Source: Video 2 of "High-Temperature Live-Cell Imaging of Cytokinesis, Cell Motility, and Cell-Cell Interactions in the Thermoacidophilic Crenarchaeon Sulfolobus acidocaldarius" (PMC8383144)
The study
The authors set up a heated microscope (heated glass-bottomed chamber plus heated oil-immersion objective) to film living cells of Sulfolobus acidocaldarius, an archaeon that grows best at 75–80°C and pH 2–3, at high resolution and close to its growth temperature.

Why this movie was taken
It is the second of two example movies of cytokinesis. The cells are wild type (strain DSM 639), unsynchronised and untreated, in conditioned growth medium on uncoated glass carrying patches of gelled medium to help cells attach. Imaging is differential interference contrast (DIC) at 75°C with a 100X 1.4 NA objective and an extra 1.5X lens. There is no fluorescent marker; the bright and dark sides of objects are DIC shading. Single panel. The methods give one frame every 10 s; the printed clock (h:min:s) runs from 00:00:00 to 00:40:00 over 241 frames. Scale bar 2 µm. Out-of-focus objects may lie away from the glass surface.

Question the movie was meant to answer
What does division of a living cell look like at this temperature, in timing, geometry and cell shape, and what do the cells do before and after it?

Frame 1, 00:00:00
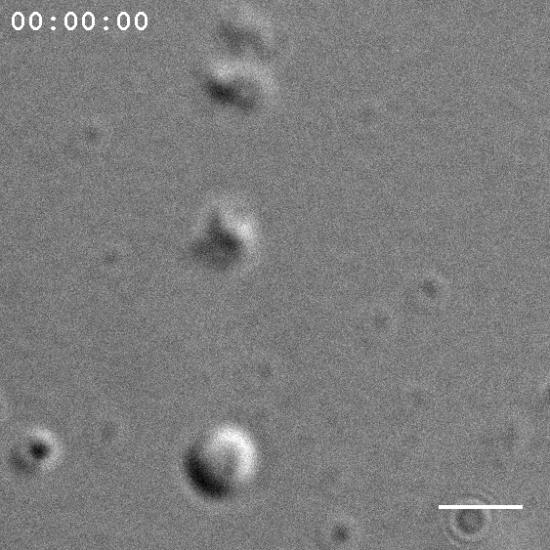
Sulfolobus acidocaldarius has no rigid peptidoglycan wall: a tetraether-lipid membrane, largely a monolayer, encloses each cell under a flexible protein S-layer. From other work, it spends most of its cycle in G2 with two chromosome copies, then segregates them and divides. CdvA recruits an ESCRT-III ring of CdvB at mid-cell. Proteasomal removal of CdvB then frees CdvB1 and CdvB2 to constrict the membrane, while the AAA-ATPase Vps4 (CdvC) disassembles the polymers. The proteins are unlabelled here, so DIC can report only outline and furrow geometry. The experiment asks how fast and how symmetrically a living cell closes that furrow at 75°C, and what shape the cell and its daughters take.

The one cell in good focus, low in the field, is still undivided. Its outline is smooth and almost circular, with no furrow or elongation, which suggests that no constriction has begun, although a furrow facing the glass could be hidden. It measures roughly 1.7 µm across, slightly above the 1.6 µm mean reported for this species under similar imaging (PMC11178785), so it could be late in its cycle, but so small a difference cannot show that. The blurred, irregular bodies above it could be gel, debris or cells off the focal plane; their uneven shading cannot be read as division.

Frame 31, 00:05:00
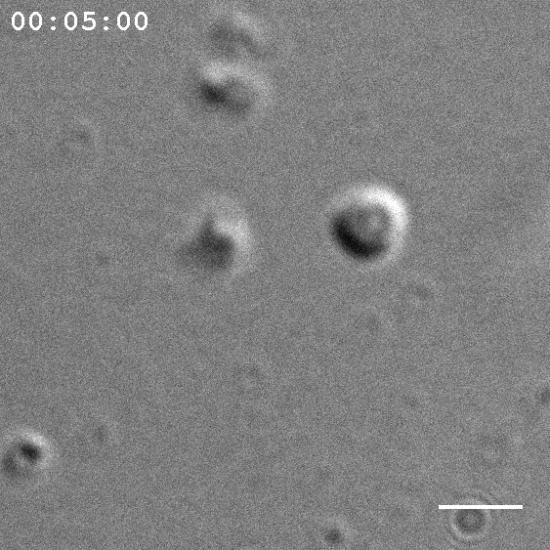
No cell has divided yet. The change is in where undivided cells sit. The large cell stayed low in the field until about 03:10, then set off: at 03:30 it passed close to a smaller cell, slightly out of focus, and by 03:40–04:00 it had come to rest beside the irregular anchored body, after roughly 5 µm in about half a minute. A smaller cell, about 1.4–1.5 µm, was already present while the large one was intact, so it is a visitor, not a daughter. The two touched only briefly and parted.

The large cell is loosely held at best. From other work, glass-adhered cells of this species twitch: Aap adhesion pili extend, retract at about 0.3 µm/s and drag the cell in a jerky random walk, whereas archaella are not needed for it (PMC11178785). Pilus retraction could account for the trip, but at 75°C thermal motion alone could carry a briefly detached cell this far, and DIC shows no pili. The cell is still round and unfurrowed, suggesting ESCRT-III constriction has not begun. The blurred bodies barely moved and kept their shapes, so they are anchored.

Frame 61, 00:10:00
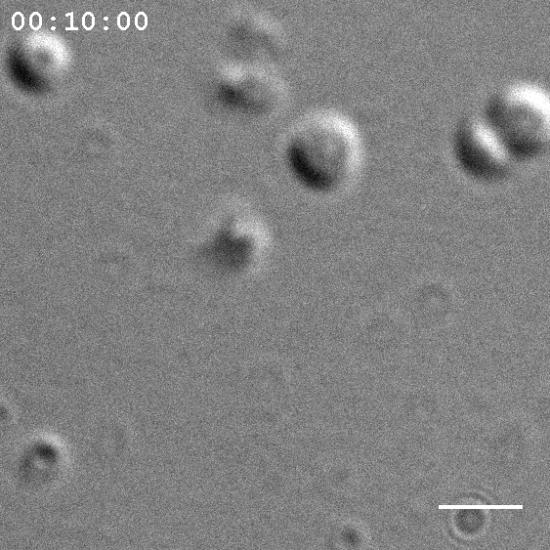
The large cell has stopped wandering and settled, still undivided. It moved about 2 µm toward the blurred bodies in several small back-and-forth steps and by about 07:00 held its place beside them, then kept it to 10:00 within about 0.1 µm apart from a small drift shared with those anchored objects. A jerky approach ending in a firm hold would fit twitching that stops when pili or the S-layer grip the gel or glass, but that is a guess. It remains about 1.7–1.9 µm across and looks slightly egg-shaped, but has no furrow or waist, so there is still no sign of ESCRT-III constriction.

A two-lobed body first seen at 06:40 is probably one pair of cells, which stays joined for more than three minutes as it tumbles past the anchored bodies, lies against the settled cell from about 08:30 to 09:20, and moves off. It does not dislodge that cell. Its cleft could suggest late cytokinesis, but the lobes are clearly unequal, one small and the other nearly the size of the settled cell. Wild-type division is nearly symmetric in other work (PMC7372223), so two adhering cells are more likely. No division was seen to start or finish.

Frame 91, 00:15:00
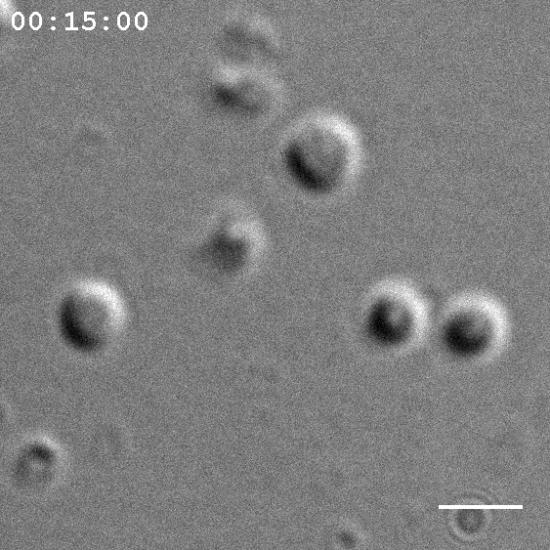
The settled cell is still in its pre-division state and now looks firmly held. It kept its place beside the anchored bodies for the whole interval, drifting only with them, while other cells came and went within seconds. One lay about 2.4 µm away at 14:10, and one, perhaps the same, touched its far side at 14:30 and was off again ten seconds later, without shifting it. The cell remains about 1.8 µm across and has relaxed from egg-shaped to nearly round, with no waist. That small change is probably the flexible envelope adjusting. It shows no sign of ESCRT-III constriction, though DIC could not reveal a ring that has assembled but not yet begun to constrict.

At 15:00 two round cells of about 1.4–1.5 µm lie almost touching. They are about the size of newborn daughters, but they are not a fresh division: both were already separate cells, more than 2 µm apart, at 14:40 and 14:50, and then came together. Other work shows that retracting Aap pili support such cell-to-cell encounters (PMC11178785), though drifting would also bring two cells together.

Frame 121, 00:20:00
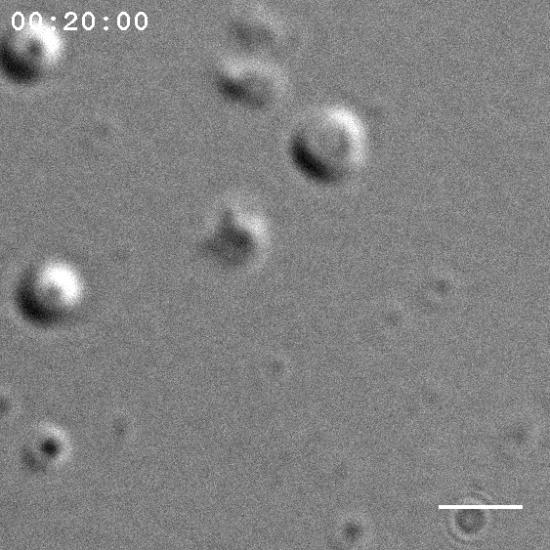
The settled cell is still waiting before constriction, halfway through the movie. It stays about 1.8 µm across and nearly round, with no lasting elongation or waist, and moves only with the anchored bodies. Another cell was pressed against it at 15:50 and gone ten seconds later, yet it neither shifted nor deformed lastingly, so its hold on the surface is stronger than these brief contacts. ESCRT-III may already have assembled at mid-cell, or the cell may still be in G2; an unlabelled outline cannot distinguish these.

The two smaller cells that met at 15:00 make a short-lived contact. They lay against each other at 15:10 and 15:20 and had separated by 15:30. Two similar cells, probably the same ones, stood about 2.5 µm apart at 15:50, touched or nearly touched again at 16:10–16:20, and parted by 16:30. Repeated touching and parting, with each cell keeping its size and roundness, is the behaviour of independent neighbours, not of sisters finishing division. Reversible adhesion, perhaps through pili, is a likely basis, though none is visible. The cells now near the left edge are also unfurrowed, and no division has been captured.

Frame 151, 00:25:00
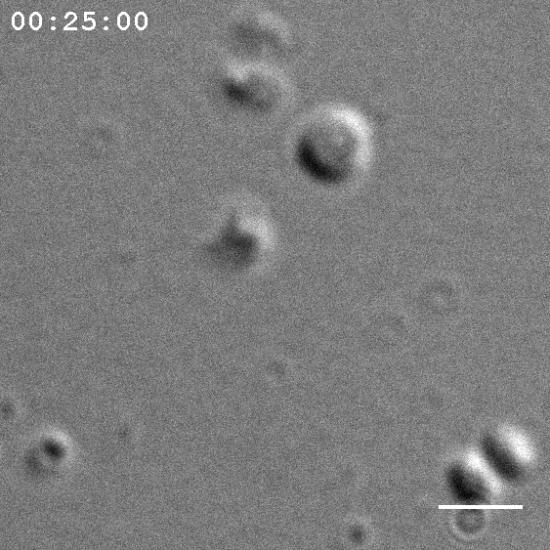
The settled cell still shows no constriction at 25 minutes: it remains about 1.8 µm across, rounded, without a waist or lasting elongation. Another cell hovered around the anchored bodies from about 22:00, came against the settled cell near 23:10 and had moved off by 23:30 without dislodging it.

Two-lobed bodies appear twice near the lower right: at 21:50–22:10, and again at 25:00. At 25:00 the lobes are similar in size and broadened along their shared face, with centres only about 1 µm apart and a deep cleft between them. Symmetric ESCRT-III constriction would give this geometry, but no parent was seen furrowing. Two separate, unequal cells lay nearby at 23:20, and a single compact, sometimes notched body from 24:00 to 24:50, so chance adhesion or a tumbling pair seen end-on are both possible.

What looks like one round cell travelled from the left edge to the lower middle by 22:30. It advanced in irregular steps, from almost nothing to about 3 µm in ten seconds, and partly doubled back. From other work, this jerky random walk is typical of cells twitching on glass with Aap pili (PMC11178785); brief release and recapture by the surface would look similar.

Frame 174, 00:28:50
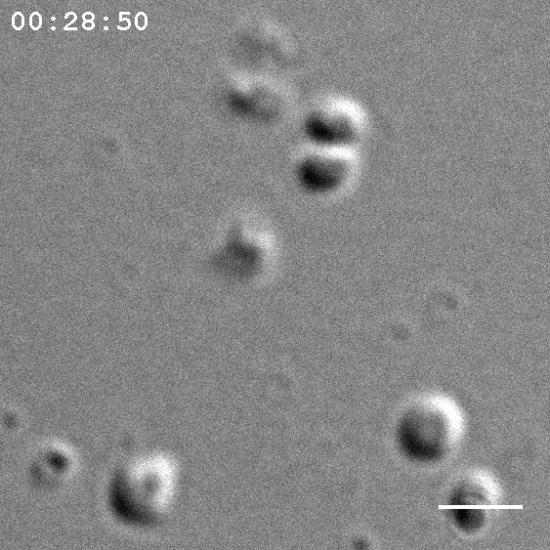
The settled cell has entered cytokinesis. It was still rounded and unfurrowed at 25:50; ten seconds later it was narrower, angular and indented on both sides at mid-cell, with two halves whose centres lay about 0.7 µm apart. The cleft then deepened steadily, moving those centres to about 1.0–1.1 µm apart by 27:20–27:30, when it nearly spanned the cell, and changed little to 28:50. Visible constriction therefore took about a minute and a half, after nearly 19 minutes in one place. The progressive furrow and fixed position argue against two cells merely meeting.

The daughters are nearly equal, and the pair is about 2.5 µm long, against 1.8–1.9 µm for the parent. From other work, this fits proteasomal removal of CdvB releasing CdvB1/CdvB2 to constrict. The sudden angular shape and the flat facing sides fit the S-layer, which flattens the membrane beside the furrow and speeds constriction; cells lacking it stay round or dumbbell-shaped (PMC12207459). None of these proteins is visible here, and DIC cannot show whether a thin membrane bridge still joins the daughters.

The two-lobed body at 25:00 was a single compact body by 25:10, so it remains an unproven division.

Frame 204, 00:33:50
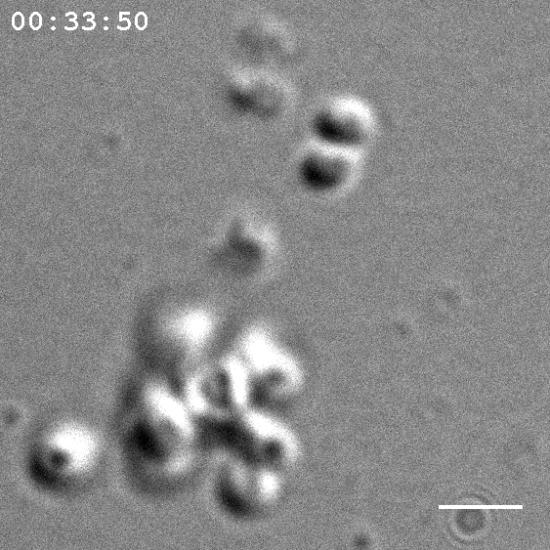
The daughters have stayed paired for more than six minutes since the furrow nearly spanned the parent, so closing the furrow and moving apart are separate steps here. Their centres remain about 1.1 µm apart and the cleft is still deep. The only change is a small one: late in the interval the daughters have shifted slightly sideways against each other, so their shared face now lies more obliquely, and the outer daughter looks a little rounder. That suggests some freedom to pivot, but does not show that abscission is complete. A thin membrane bridge, S-layer contact or attachment of both cells to the substrate could each hold them together, and DIC cannot choose between these.

The clump of several bodies below them is not new division: it showed at the lower left edge from 31:50, withdrew, and came fully into view from 33:10 to 33:50. Other work shows Sulfolobus cells aggregating through Ups pili after UV damage, but these cells are untreated, so adhering cells or gel-bound material are both possible. Single cells also came and went, two of them close to the pair at 31:30 and 32:10, without dislodging it.

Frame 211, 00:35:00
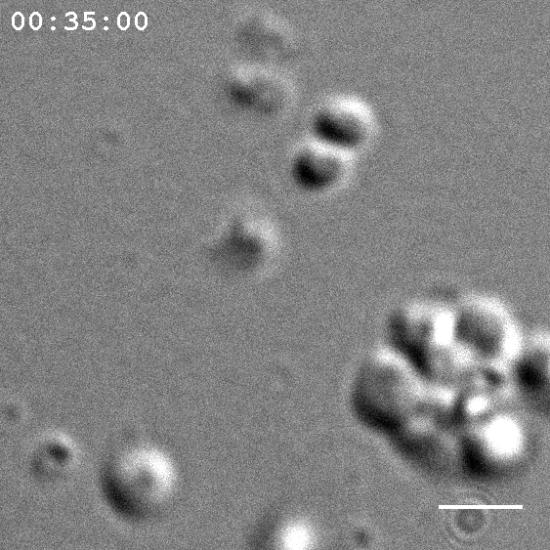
The two daughters are still held together, but they are pivoting against each other rather than pulling apart. The daughter nearer the middle of the field swung sideways around its sister by roughly 15°, mostly by 34:20, and then held. Their centres stay about 1.2 µm apart, while the swung daughter looks rounder and the side notches a little more open. This continues the earlier slippage, so the broad flattened contact is probably giving way to a smaller one. A narrow membrane bridge or flexible S-layer adhesion would both permit such pivoting, so abscission remains unproven.

The passing clump now looks more like adhering cells than gel: it resolves into several rounded, cell-sized lobes that stay together as it turns and drifts away to the right. What holds them is not visible. The lone cell at lower left simply drifted off a small stationary body, so their separation is not a division.

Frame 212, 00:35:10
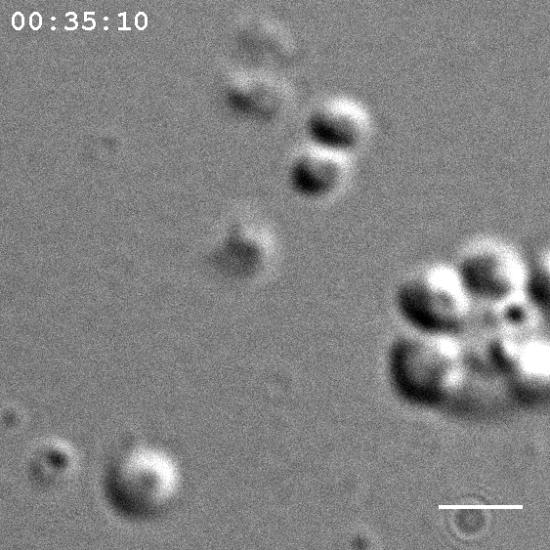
The cells in the passing clump are firmly stuck to one another. In ten seconds the group moved roughly 1–1.5 µm and turned about 20°, yet its rounded members, each about 1.5 µm across, kept the same neighbours and similar spacing. Loosely jostling cells would have rearranged, so S-layer contacts, pili or shared gel probably bind them, and flow or thermal motion could carry the whole group. The gap now clearer between its two nearest cells comes with this turn and with sharper focus, and is no evidence of a furrow.

The two daughters remain paired, with centres still about 1.2 µm apart. The earlier swing eased back by perhaps 5°, which is close to measurement error. They are therefore not steadily peeling apart; the contact seems to let them rock both ways. Whether a membrane bridge or only surface adhesion holds them is still unresolved.

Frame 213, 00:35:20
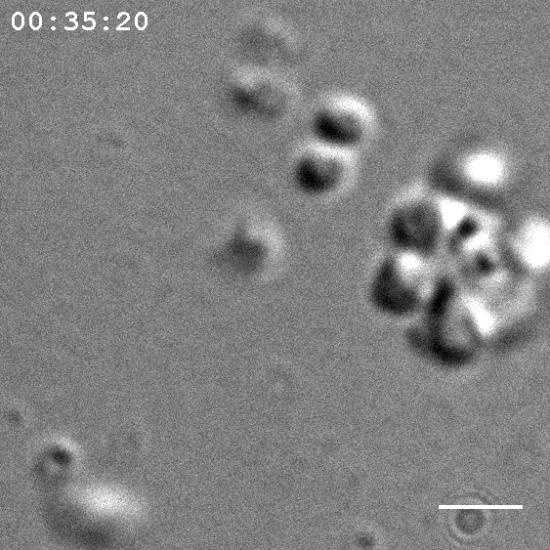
The cells in the clump are bound into one nearly rigid body. In ten seconds it turned by roughly 50–60° and moved about 1–2 µm, yet five recognisable members and a small dense body between them kept nearly the same relative positions, with cells still about 0.8 µm apart at their closest centres. The small body is therefore probably bound in too, perhaps gel, debris or a vesicle. Pili, S-layer contacts or gel could all be the glue. The clump came back toward the daughters, so the rightward drift I described earlier was not a steady departure; thermal wandering or changing currents fit better, though archaella could contribute.

The daughters stay paired about 1.2 µm apart, drifting slightly with the anchored bodies, so the nearby movement did not detach or separate them. The lone cell swung back about 1 µm toward the small stationary body. Its stretched look comes with defocus, probably plus motion, and does not show pre-division elongation.

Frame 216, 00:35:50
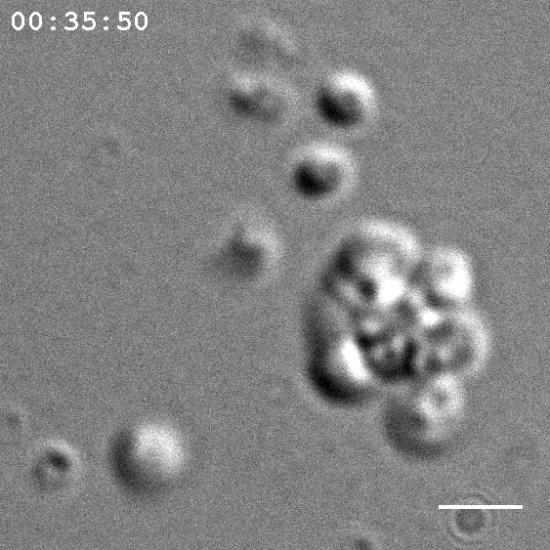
The two daughters have come apart, about eight minutes after the furrow nearly spanned the parent and nine and a half after it first showed. Their centres jumped from about 1.2 to 1.7 µm by 35:30, reached roughly 2.3 µm at 35:40, then fell back to about 1.8 µm, with clear medium between them. The inner daughter held its place while the outer one moved away, then returned almost exactly to where it had been at 35:30. The flattened contact is gone, and both are now round and about 1.4 µm across, the size expected from even division of a 1.8 µm cell.

Abscission is therefore probably complete: a broad bridge is excluded. The precise return looks like an elastic hold, which could be attachment to the surface, pili, or a tether to the sister too thin for DIC; thermal motion is also possible. The sudden release suggests a last link gave way. The clump first came against the inner daughter in the same ten seconds and had moved off by 35:50, so jostling may have helped, though one coincidence cannot prove it.

The clump's outline changed as it turned; out-of-plane tumbling could explain this, but "nearly rigid" is now less certain.

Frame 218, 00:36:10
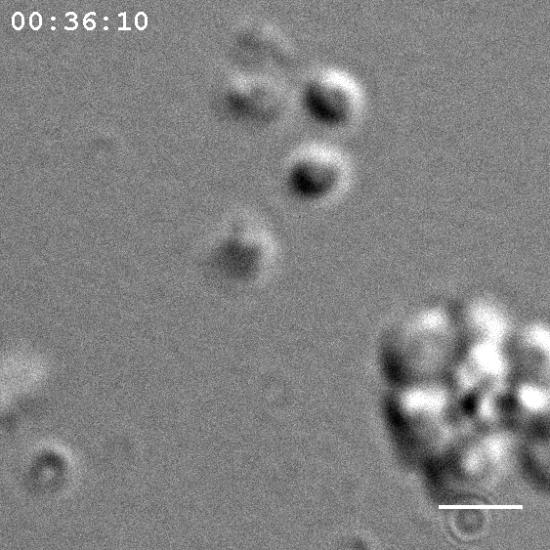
The daughters now behave as two separate cells, yet neither drifts away. Their centres stay about 1.8 µm apart with clear medium between them through all 20 seconds, and both remain round, without the flattened contact returning. The outer daughter swings about 8° around its sister, toward the anchored bodies, mostly in the last ten seconds. A free cell of this size at 75°C should diffuse several micrometres in 10 s, so something still restrains it. Attachment to glass or gel is the simplest explanation; a tether too thin for DIC would also allow a swing at fixed distance, so abscission remains probable rather than proven.

The clump, in contrast, leaves. Its view changes by 36:00, then it travels roughly 2 µm away from the daughters with its members' arrangement nearly intact, which again favours tumbling over rearrangement. The daughters stay apart without it, so it is not wedging them open. The lone cell has left its place; the blurred body at the left edge is probably that cell, defocused.

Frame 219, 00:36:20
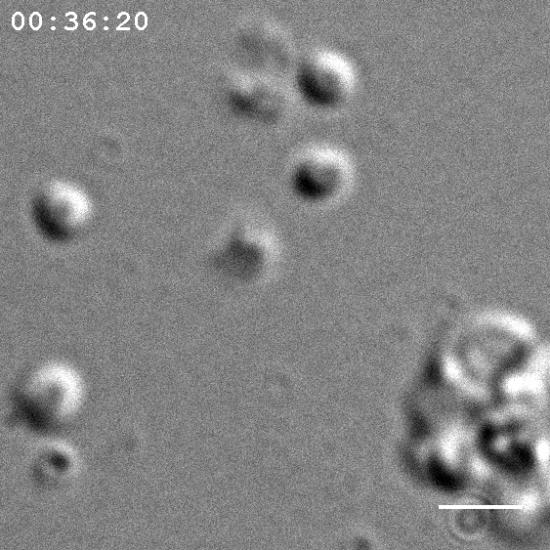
The daughters have moved farther apart again, which weakens the case for a short link between them. The outer daughter moved about 0.5 µm away from its sister while swinging another 7–8° toward the anchored bodies, so their centres went from about 1.8 to 2.3 µm apart. Its sister barely moved. The swing at fixed distance that I offered as compatible with a tether has therefore not held; only a slack or stretchy one would fit. The same spacing appeared briefly at 35:40, so this may be thermal wandering of a loosely held cell, now perhaps resting against the anchored bodies. Both daughters stay round and unfurrowed.

A different round cell of about 1.4 µm appeared near the left edge within these ten seconds, showing how fast unattached cells arrive. The defocused cell below it has come into focus. The clump has tumbled to a new view, so its members can no longer be matched one by one.

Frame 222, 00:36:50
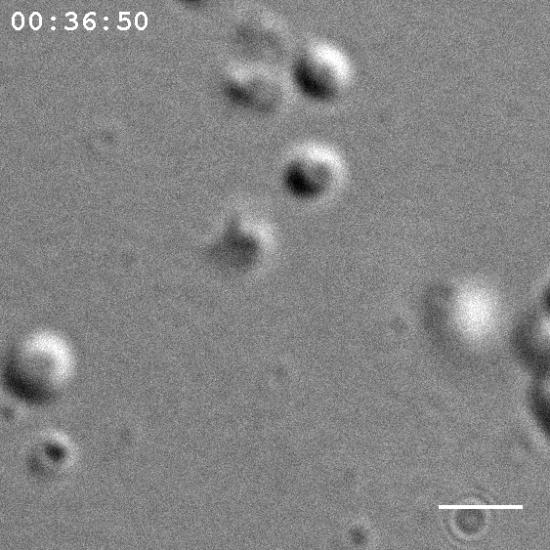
The daughters hold their new separation, which supports completed division without proving it. Their centres stay about 2.3–2.4 µm apart across clear medium for all 30 seconds, with no rebound like the one at 35:40. The outer daughter keeps its place beside the anchored bodies and moves with their late drift. Its sister also stays within a few tenths of a micrometre, so attachment to gel or glass probably holds each one. Both remain round and unfurrowed.

A free cell gives a useful comparison: the small one near the left edge had gone by 36:30, when a similar cell appeared about 4 µm away and then moved a further 3 µm in ten seconds. If it is the same cell, thermal motion in hot medium could carry it that far without swimming. The larger cell below defocuses and returns within about 1 µm, so it is probably loosely held, unless another replaced it.

The clump moves mostly out of view. A blurred body appears beside it at 36:50, either a free cell or a detached member.

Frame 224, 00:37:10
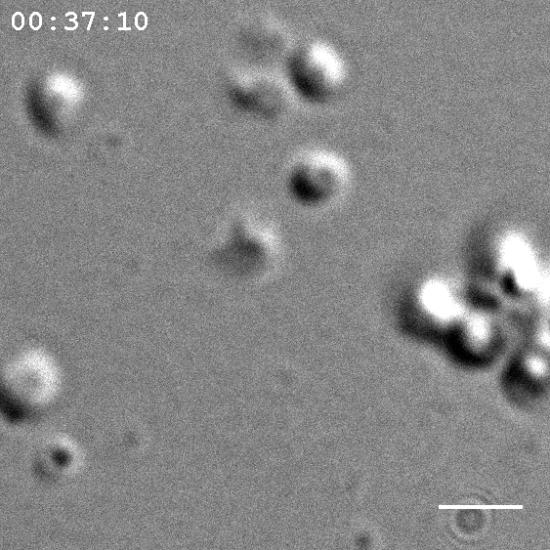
The daughters continue to behave as separate, individually held cells, about 2.4–2.5 µm apart with no visible link. The inner one moves only with the anchored bodies' slight drift. The outer one shifts about 0.3 µm toward those bodies and now looks slightly oval beside them, perhaps from contact or tilt, but it has no waist. Their independent small shifts favour separate surface attachments over a short tether, though an unresolved slack one remains possible.

The clump returns to view, so its earlier exit was another excursion. A row of three rounded cells at 37:00 probably reappears at 37:10, turned by about 50° and carried roughly 1–2 µm inward. That again suggests adhesion, with tumbling rather than constriction changing its outline. The blurred body beside it has vanished; it may have joined, left or never detached.

A cell entering at upper left moves about 1 µm in ten seconds and looks egg-shaped by 37:10. Without a furrow, this is not evidence of division; tilt, focus or envelope flexibility could explain it.

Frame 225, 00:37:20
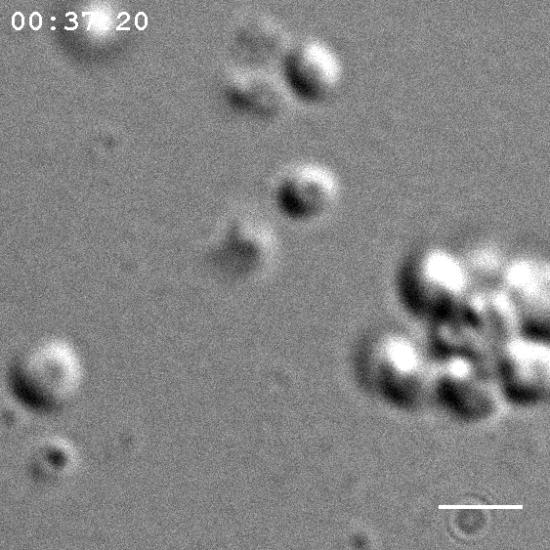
The daughters' separation grows again, and this time the inner daughter does the moving. After holding almost still, it steps about 0.3–0.4 µm away from its sister, beyond the slight drift of the anchored bodies, taking their centres from about 2.5 to 2.9 µm apart. The outer daughter follows only that drift. Staying put and then stepping suits an attachment that slips or re-forms; from other work, retraction of Aap pili moves adhered cells in such jerks (PMC11178785), though no pilus is visible here. This is the widest gap so far, across clear medium, and further weakens the case for a short tether. Completed abscission is now the simplest reading, although an extensible thread would be invisible. Both cells remain unfurrowed.

The clump moves farther into view, showing several rounded cells around a finely textured centre. That centre may be gel, debris or overlapping cells, and could help bind them. Gaps now visible between cells probably reflect tumbling, but rearrangement is possible because members cannot be matched securely.

The egg-shaped cell has left its place; the defocused one about 2 µm away may be it, carried off by thermal motion, flow or swimming.

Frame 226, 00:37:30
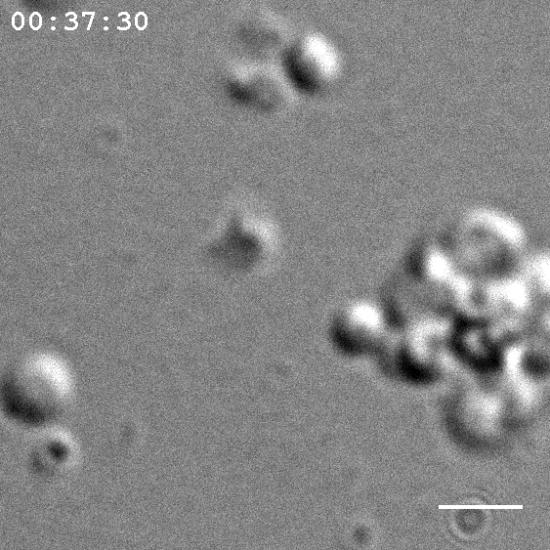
The inner daughter has broken free of its place and left its sister, the strongest evidence yet that abscission is complete. It was in focus, about 2.9 µm from its sister, at 37:20 and is gone from there ten seconds later. The outer daughter stays beside the anchored bodies, moving only with their slight drift, so nothing visibly pulled on it. A short tether is now very unlikely, though an invisible long thread cannot be formally excluded. The inner daughter's shift before release fits a loosening surface attachment rather than a stretching bridge. Thermal motion or flow could have carried it off once detached. Twitching is another possibility: pili retracting at about 0.3 µm/s (PMC11178785) could move it some 3 µm in this time. Archaellar swimming is less expected, because other work finds archaella induced mainly by nutrient limitation (PMC6396743), though the conditioned medium leaves it open.

Its destination is uncertain: it may have left the focal plane or joined the clump, where a round cell of about 1.3 µm now projects from the near edge. That cell could equally be an existing member exposed by tumbling, since the clump shows a new, more crowded view. The lone cell at lower left moves about 0.3 µm toward the small stationary body and remains unfurrowed.

